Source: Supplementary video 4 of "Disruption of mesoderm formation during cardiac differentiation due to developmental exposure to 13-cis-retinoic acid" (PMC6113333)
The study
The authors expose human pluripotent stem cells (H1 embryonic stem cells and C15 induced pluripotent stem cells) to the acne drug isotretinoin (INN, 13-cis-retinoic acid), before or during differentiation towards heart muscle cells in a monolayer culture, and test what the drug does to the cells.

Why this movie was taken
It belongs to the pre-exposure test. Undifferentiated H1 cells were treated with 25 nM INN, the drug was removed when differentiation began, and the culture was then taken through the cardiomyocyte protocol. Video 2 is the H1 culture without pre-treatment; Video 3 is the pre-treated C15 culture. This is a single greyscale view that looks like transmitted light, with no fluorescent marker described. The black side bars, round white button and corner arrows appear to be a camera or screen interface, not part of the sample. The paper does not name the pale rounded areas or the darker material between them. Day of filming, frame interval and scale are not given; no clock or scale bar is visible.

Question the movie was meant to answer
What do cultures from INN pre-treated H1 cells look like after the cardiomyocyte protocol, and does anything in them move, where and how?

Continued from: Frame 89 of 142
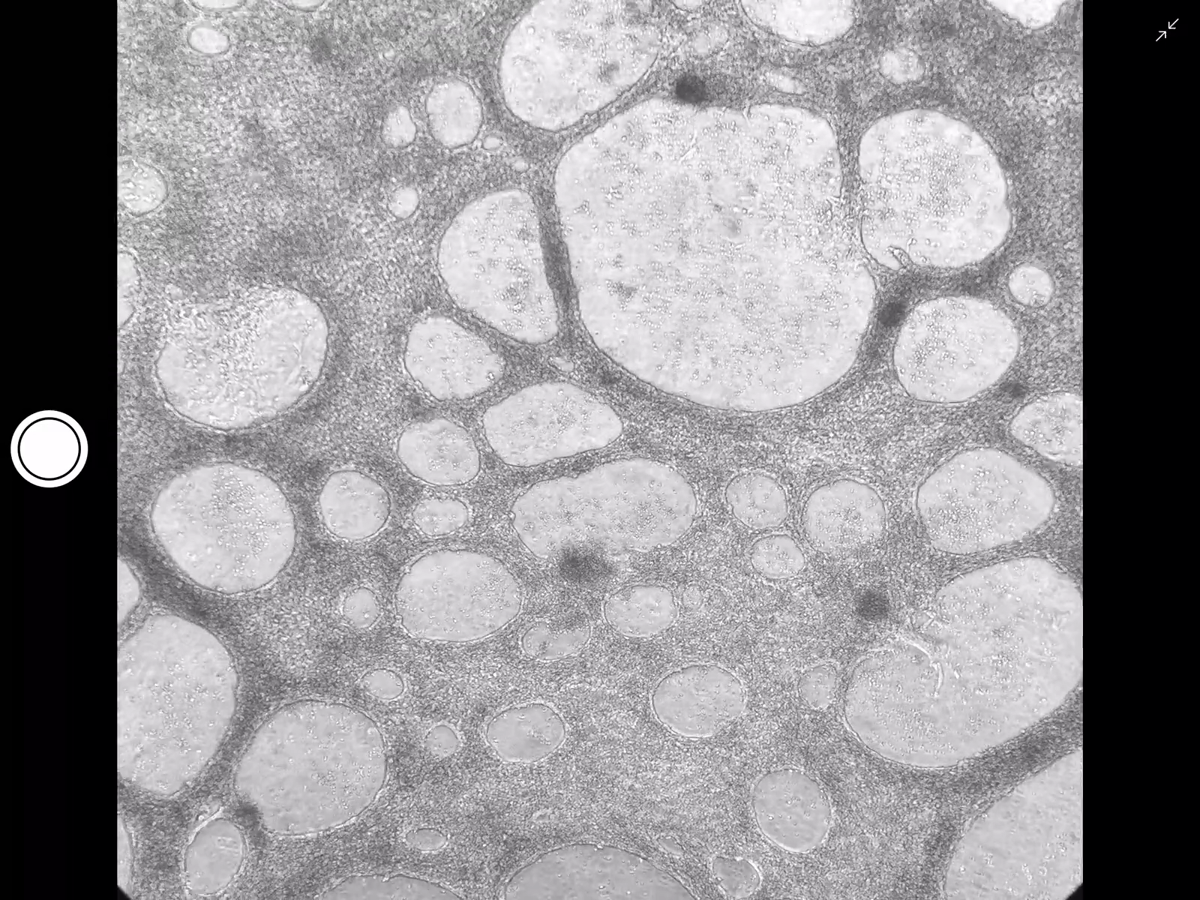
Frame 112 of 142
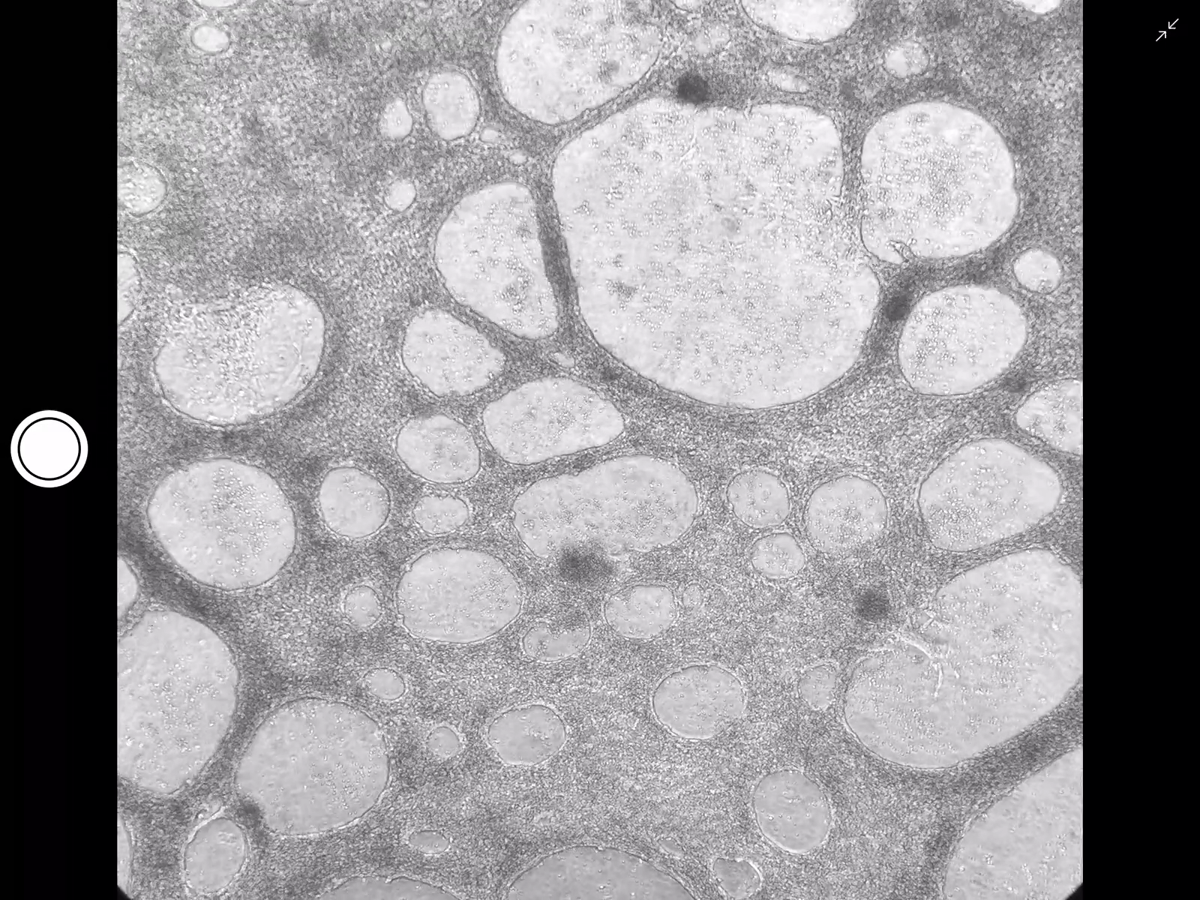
The tissue still beats on the same roughly 11-frame cycle, with no sign of fatigue or remodelling: the flanks travel as far in this beat as in the first. Frames 101 and 112 show almost the same shape, and frame 111 closely matches frame 89, two periods earlier. The same openings, strands and fixed dark spots remain. The upper right now sits farther up and outward than at frame 89, because frame 112 falls slightly later in its beat.

The latest beat also repeats its internal timing. The roof of the upper-right opening is highest around frame 105, although the opening is tallest near 107 as its floor sinks, whereas the lower-left tissue travels farthest inward near 106 and is back by 112. The oval opening beside the left dark spot again first narrows and grows taller, then is smallest near 107. Its width recovers before its full height, so the surrounding cardiomyocytes probably do not all shorten and relax together, although mechanical lag could contribute. Such reproducibility favours a stable pacemaker and conduction route, but no electrical or calcium signal here confirms either.

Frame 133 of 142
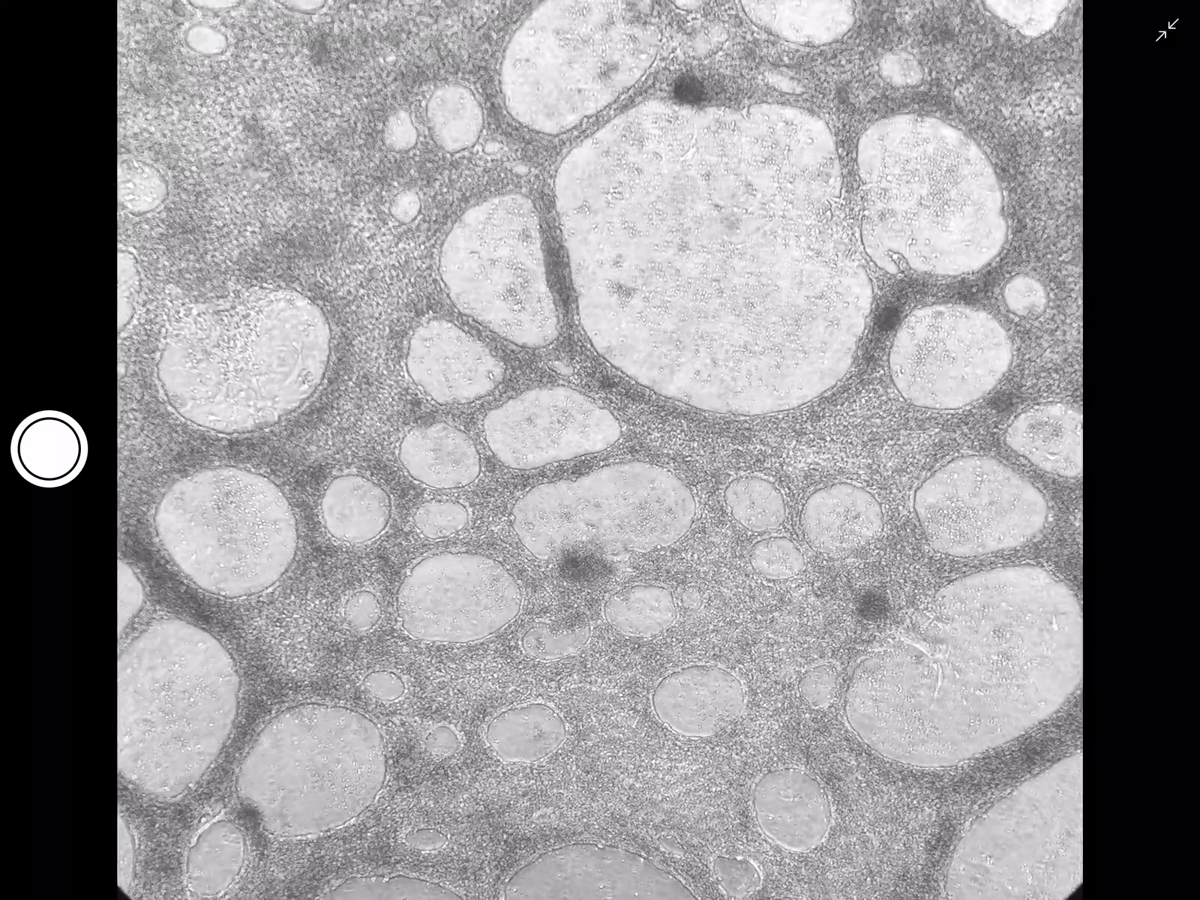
The tissue is still beating at its roughly 11-frame cycle, so contraction and recovery remain well matched and no failing or newly recruited region appears. It returns to the frame 112 shape at frame 123. Frames 122 and 133 catch a slightly earlier moment, soon after the right flank's lowest point, which explains the lowered upper right.

In the latest beat, the dark clump at the right-hand strand junction rises outward, drops inward by about frames 130-131, then begins returning. This looped path suggests successive pulls from different cardiomyocyte territories, although viscous lag could also create it. A thin strand again enters from the left margin around the inward phase.

The small opening to the right of that junction first enlarges, then becomes a tall oval, and loses about a third of its area as it rounds up. The larger opening beside the junction also shrinks, by about a quarter. Tissue around them therefore does draw in, which supports local shortening on the right, although recoil from the preceding stretch could produce the same change.

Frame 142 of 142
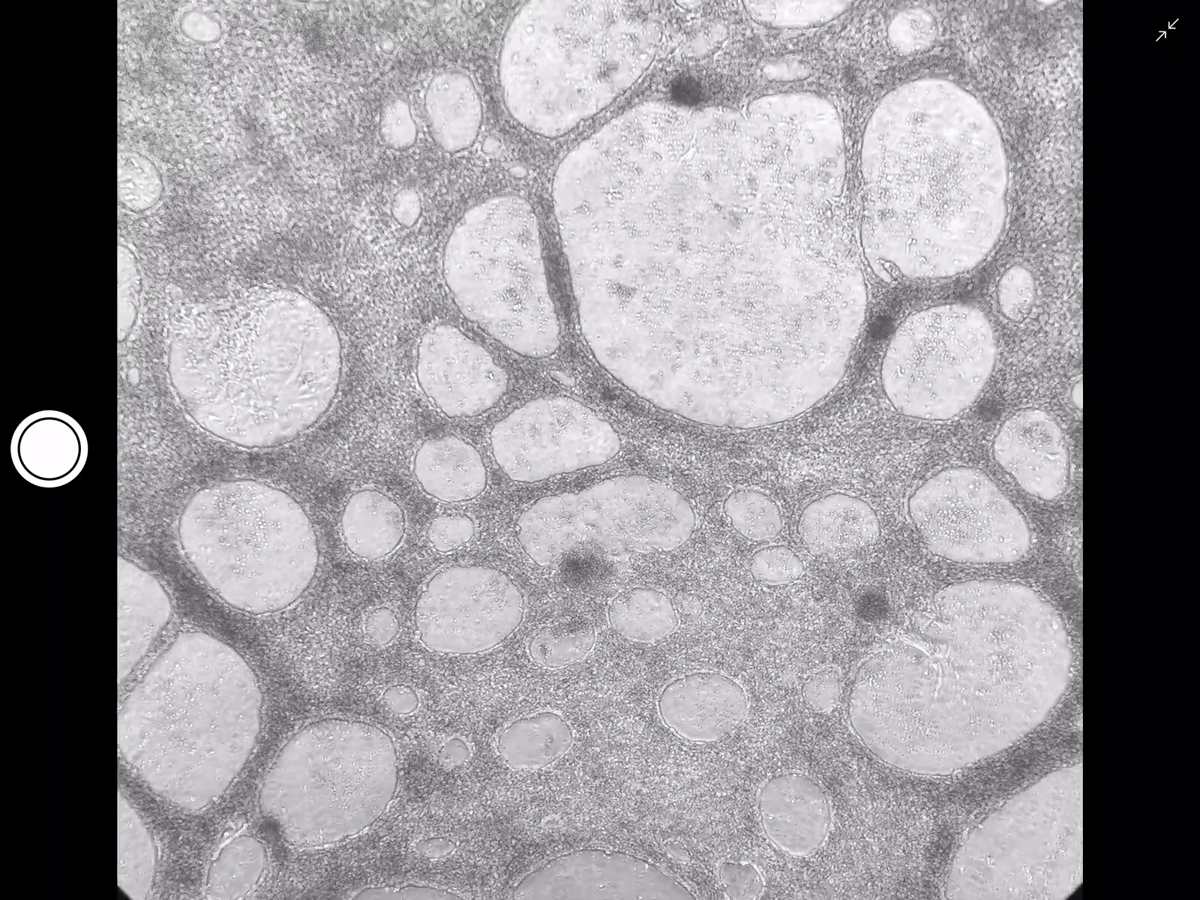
The tissue starts another beat on schedule, and the recording ends partway through it. At frame 133 the right flank had just passed its lowest point. From there the upper-right opening stretches upward while the lower left is drawn inward, farthest at about frame 139. The right-hand strand junction then drops inward by frame 141 and only begins to lift by 142, while the strand farther right is still sinking. At the end the lower left is already recoiling, while the right flank is still pulled in. The same lag has returned in successive beats, which fits a fixed conduction route or territory timing, although mechanical delay could be equally repeatable.

The oval opening beside the left dark spot again narrows and grows taller, then becomes smallest near frame 140 before widening, so local shortening remains the best explanation there.

The pre-exposed H1 culture therefore probably retained coupled, rhythmic cardiomyocytes, pulling a perforated but elastic sheet around fixed points. This view cannot show whether isotretinoin changed their number, maturity, force or true rate.

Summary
The tissue is a probably continuous, elastic sheet perforated by rounded openings, with cells that shorten together and pull on a few nearly fixed points. Cardiomyocytes coupled by gap junctions are the likely motor, though no marker identifies them. In the first beat, the lower edge dropped and both upper corners were drawn upward until about frames 4-5, the lower middle then converged (frame 6), and the lower left was releasing by frame 9 while the right had only just reached its low point. Nearly 13 beats follow each other every 11.1 frames, with the strand between two right-hand openings highest near frame 4 and last near frame 138, and with hardly any change in spacing or amplitude. The sheet showed no tearing or lasting remodelling.

No frame is a true rest. Frames 34, 45, 56 and 112 catch the left flank fully out but the right still rising. At frame 142 the right-hand junction is just starting to lift while the strand farther right is still sinking.

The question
The movie largely answers it. After the protocol, the pre-treated H1 culture is a granular network around many rounded openings, with a few compact dark spots (frame 1). Movement is clear: most of the network beats rhythmically, including both flanks, the upper corners and the lower middle, while two lower-middle dark spots and the specks inside openings stay almost still. Pre-exposure therefore did not abolish beating in this field. The untreated H1 movie (Video 2) also shows a perforated sheet with dark clumps that beats regularly, about every 23 recorded frames and with smaller displacements. One field per condition and unknown frame intervals mean that neither difference can be credited to the drug. The movie cannot give the rate in seconds, cardiomyocyte yield or force.

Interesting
1. The tissue as a whole never pauses: its mean speed stays above half its maximum throughout the beat, and the right-hand strand moves almost sinusoidally. Cells may be reactivated before relaxing fully, or territories may pull alternately, since upper tissue is most stretched when the lower middle is most shortened. The motion is certain, the cause is not, and sparse frame sampling could distort the waveform. High-speed imaging with a calcium dye, while slowing the pacing, would test this.

2. The regions keep a fixed order: in one beat the lower edge is lowest near frame 104, the upper right highest near 105, the lower left farthest inward near 106, and the right flank lowest near 109-110. Local loss of tissue area follows a similar path in the first beat, from the lower edge (frame 4) to beside the left dark spot (5-6) and then the strip below the large opening (7-8). This may reflect conduction delay or mechanical lag. In other stem-cell-derived cardiomyocyte sheets, contraction began at several sites although excitation spread in one direction (PMC7511828), so motion order alone does not give the conduction route. Voltage mapping, repeated with blebbistatin to stop contraction, would separate them.

3. Openings change area in opposite ways by region: those around the lower-middle dark spots lose about a quarter to two-fifths, by narrowing or by flattening, while the upper-right opening gains about a third at nearly the same time. Contractile cells may be unevenly distributed or aligned differently, with moderate confidence. Strain mapping followed by cardiac troponin T staining of the same field would test this.

